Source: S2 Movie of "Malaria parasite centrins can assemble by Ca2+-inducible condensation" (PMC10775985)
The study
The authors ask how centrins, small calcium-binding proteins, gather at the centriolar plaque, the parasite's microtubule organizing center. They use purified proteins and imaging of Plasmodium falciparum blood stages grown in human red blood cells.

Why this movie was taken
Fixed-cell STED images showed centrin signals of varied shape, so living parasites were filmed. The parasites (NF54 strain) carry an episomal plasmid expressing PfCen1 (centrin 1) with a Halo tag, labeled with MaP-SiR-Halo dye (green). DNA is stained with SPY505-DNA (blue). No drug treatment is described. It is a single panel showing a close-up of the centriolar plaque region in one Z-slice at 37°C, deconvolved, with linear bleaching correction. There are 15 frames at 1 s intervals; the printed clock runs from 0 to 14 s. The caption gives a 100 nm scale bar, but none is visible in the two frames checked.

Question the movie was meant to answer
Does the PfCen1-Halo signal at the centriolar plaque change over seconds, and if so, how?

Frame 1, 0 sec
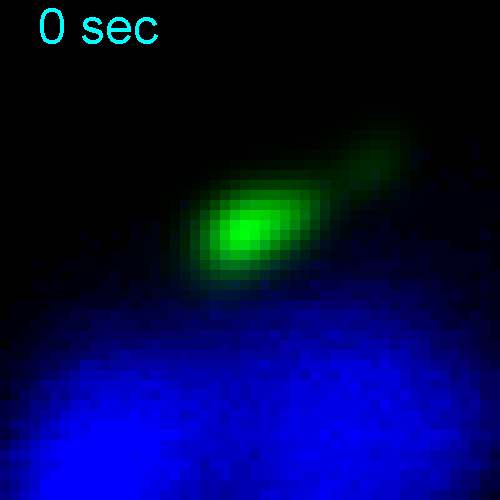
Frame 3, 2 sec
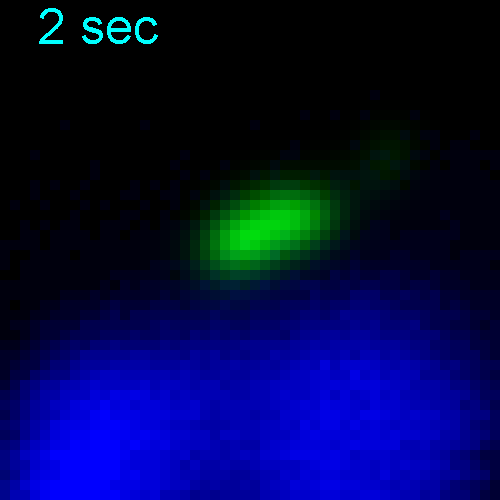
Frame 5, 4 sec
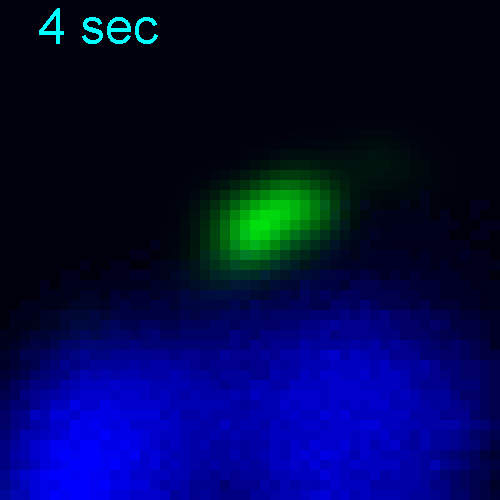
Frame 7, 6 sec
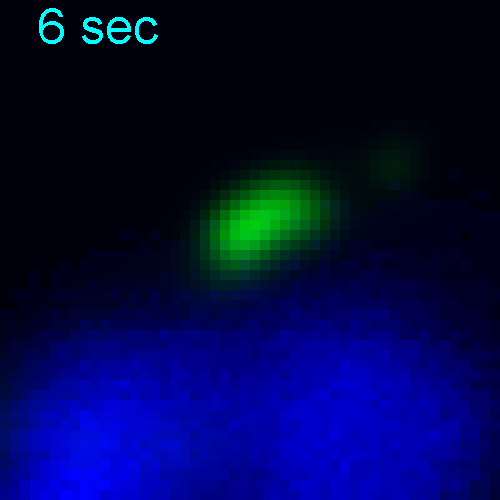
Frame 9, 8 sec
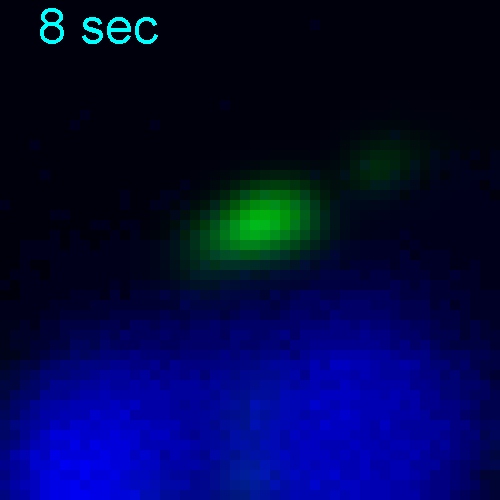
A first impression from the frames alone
A weak satellite PfCen1 accumulation keeps returning at nearly the same place. Seen: a small lobe is clear at 0, 3, 5, 8, 9, 10 and 14 s, nearly absent at 7 s and only a haze at 4 and 12 s, yet always reappears close to one site. Established: plaques duplicate during schizogony, so two nearby centrin foci can occur. Inference: the lobe could be a nascent daughter outer plaque, a tethered satellite, or the in-focus edge of a larger structure. Its stable position argues against a freely diffusing cluster.

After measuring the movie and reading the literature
Faint second centrin spot that stays put
In the one living malaria parasite filmed this way, a faint extra spot or shoulder of centrin sits about a quarter of a micrometre from the main centrosome signal in all 15 frames; what it is remains untested, and its joining and leaving the main outline may account for part of the 'stretching' the authors plotted.

What cannot be tested here comes first. This is one cell, one Z-slice, 14 seconds and one marker. Nothing in the movie can say whether the small lobe is a daughter plaque, part of the same plaque, or a tethered satellite.

What is seen. Malaria parasites copy their centrosome, the centriolar plaque, repeatedly, so a second centrin spot is of interest. With raised gain, extra signal lies at one site in 15 of 15 frames. It is a separate peak in 14 and has a dip before the main body in 13; at 4 and 12 s it is only a shoulder. It sits about 265 nm away, is about as small as the microscope's spot, and carries 2-18% of the main signal. It lies farther from the DNA than the main body. The round focus in S1, the only other live STED movie, has no lobe. That argues against a processing feature, and also means the lobe occurs in one of two such cells.

The first reader's 'keeps returning' is too strong: the lobe dims but does not fully leave. Whether the dimming is biology is undecided. Static simulated pairs at 90-120 photons, which match the main body's jitter, flicker this much in 30-13% of runs and dip this low in 10-7%. Width-based estimates imply more photons, which would favour real change. The apparent trade between lobe and main body follows from bleaching correction.

Best explanation, inferred: a weak or out-of-plane second outer-plaque focus (about 45%). Paired foci are known from fixed cells (PMC10727503; PMC8473725). The closest rival is the far end of one plaque (about 33%), supported by bridging and correlated along-axis jitter. The unequal brightness speaks against a full daughter.

In the source paper the lobe is printed in Fig 1E but not named. The text describes stretching; the reviewer replies suggest plaque duplication. So the main idea is not new.

What may be new concerns the length plot. An outline including the lobe follows the published curve (best r 0.81, p = 0.004 after correcting for choice of threshold); with the lobe removed it does not clearly do so (best r 0.45, p = 0.14). I read the plot by eye, did not test the difference directly, and do not know the authors' rule. The main body is also longer at 12 and 14 s, so some elongation may be real. Re-measuring raw data with the lobe kept separate would settle this point.

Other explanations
1) Far end or dim, tilted part of ONE elongated outer plaque (strand or cytoplasmic extension), about 0.33. For: bridged at 4 and 12 s; along-axis jitter of lobe and main correlates (r 0.57, p 0.026); outward position; the authors speculate on centrin along PfSlp. Against: dip in 13/15 frames; across-axis jitter does not correlate (r -0.39, p 0.15). Not separable from the best explanation in one Z-slice.
2) Tethered small accumulation from episomal expression, about 0.14. For: ECCAs occasionally seen in pARL lines; bright spots arise and leave plaques in S11 and S12. Against: no wandering over 14 s, very weak, and the pARL promoter is a weakened one (S1 Fig).
3) Deconvolution or noise feature, about 0.06. For: noise-like blobs with up to half the lobe's brightness appear on the nuclear side in later frames, and one exceeds the lobe box at 7 s. Against: those change place; the lobe is one-sided (mirror box 17-343 against 299-1714); S1 rings at 10-16 px reach at most 5/255.
4) Clusters diffusing past by chance, about 0.02: against 15/15 at one site.
Flicker as true gain and loss of centrin: neither shown nor excluded.

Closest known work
Nearest: PMC10775985 (opened; source). Same movie, lobe visible in Fig 1E, duplication suggested in the reviewer replies. Left as new: the lobe's fixed position, size and relative signal, and its effect on the length curve.
PMC10727503 (opened): fixed U-ExM, two centrin foci on double-branched outer plaques before plaque duplication. Same: paired close foci. Differs: fixed cells, endogenous centrin, no seconds-scale record.
PMC8473725 (opened): live PfCentrin1-GFP, second focus about 65 min after the first; fixed STED with proximal duplicated foci. Differs: live imaging could not consistently determine duplication.
PMC10180636 (opened): PfSlp, centrin-binding Sfi1-like partner; no live satellite in the passages read.
PMC6423018 (opened): guided STED method; no centrin passage.
Searches in checks showed no other live STED of Plasmodium centrin; the search covers titles and abstracts only.

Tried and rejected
Exchange of material between main body and lobe: rejected as evidence, because bleaching correction fixes the frame total. Shared focus drift: lobe and main peak intensity do not co-vary (0.02), though normalisation weakens this. Deconvolution ring: absent in S1. Flicker as pure noise: tested by matched static simulation, not rejected at 60-120 photons, rejected at 170 and above; photon number is unknown from an 8-bit deconvolved movie. My earlier statement that noise explains much of the flicker is narrowed to 'could'. DNA shift of up to 2 px was not corrected for, since the DNA dye also bleaches.

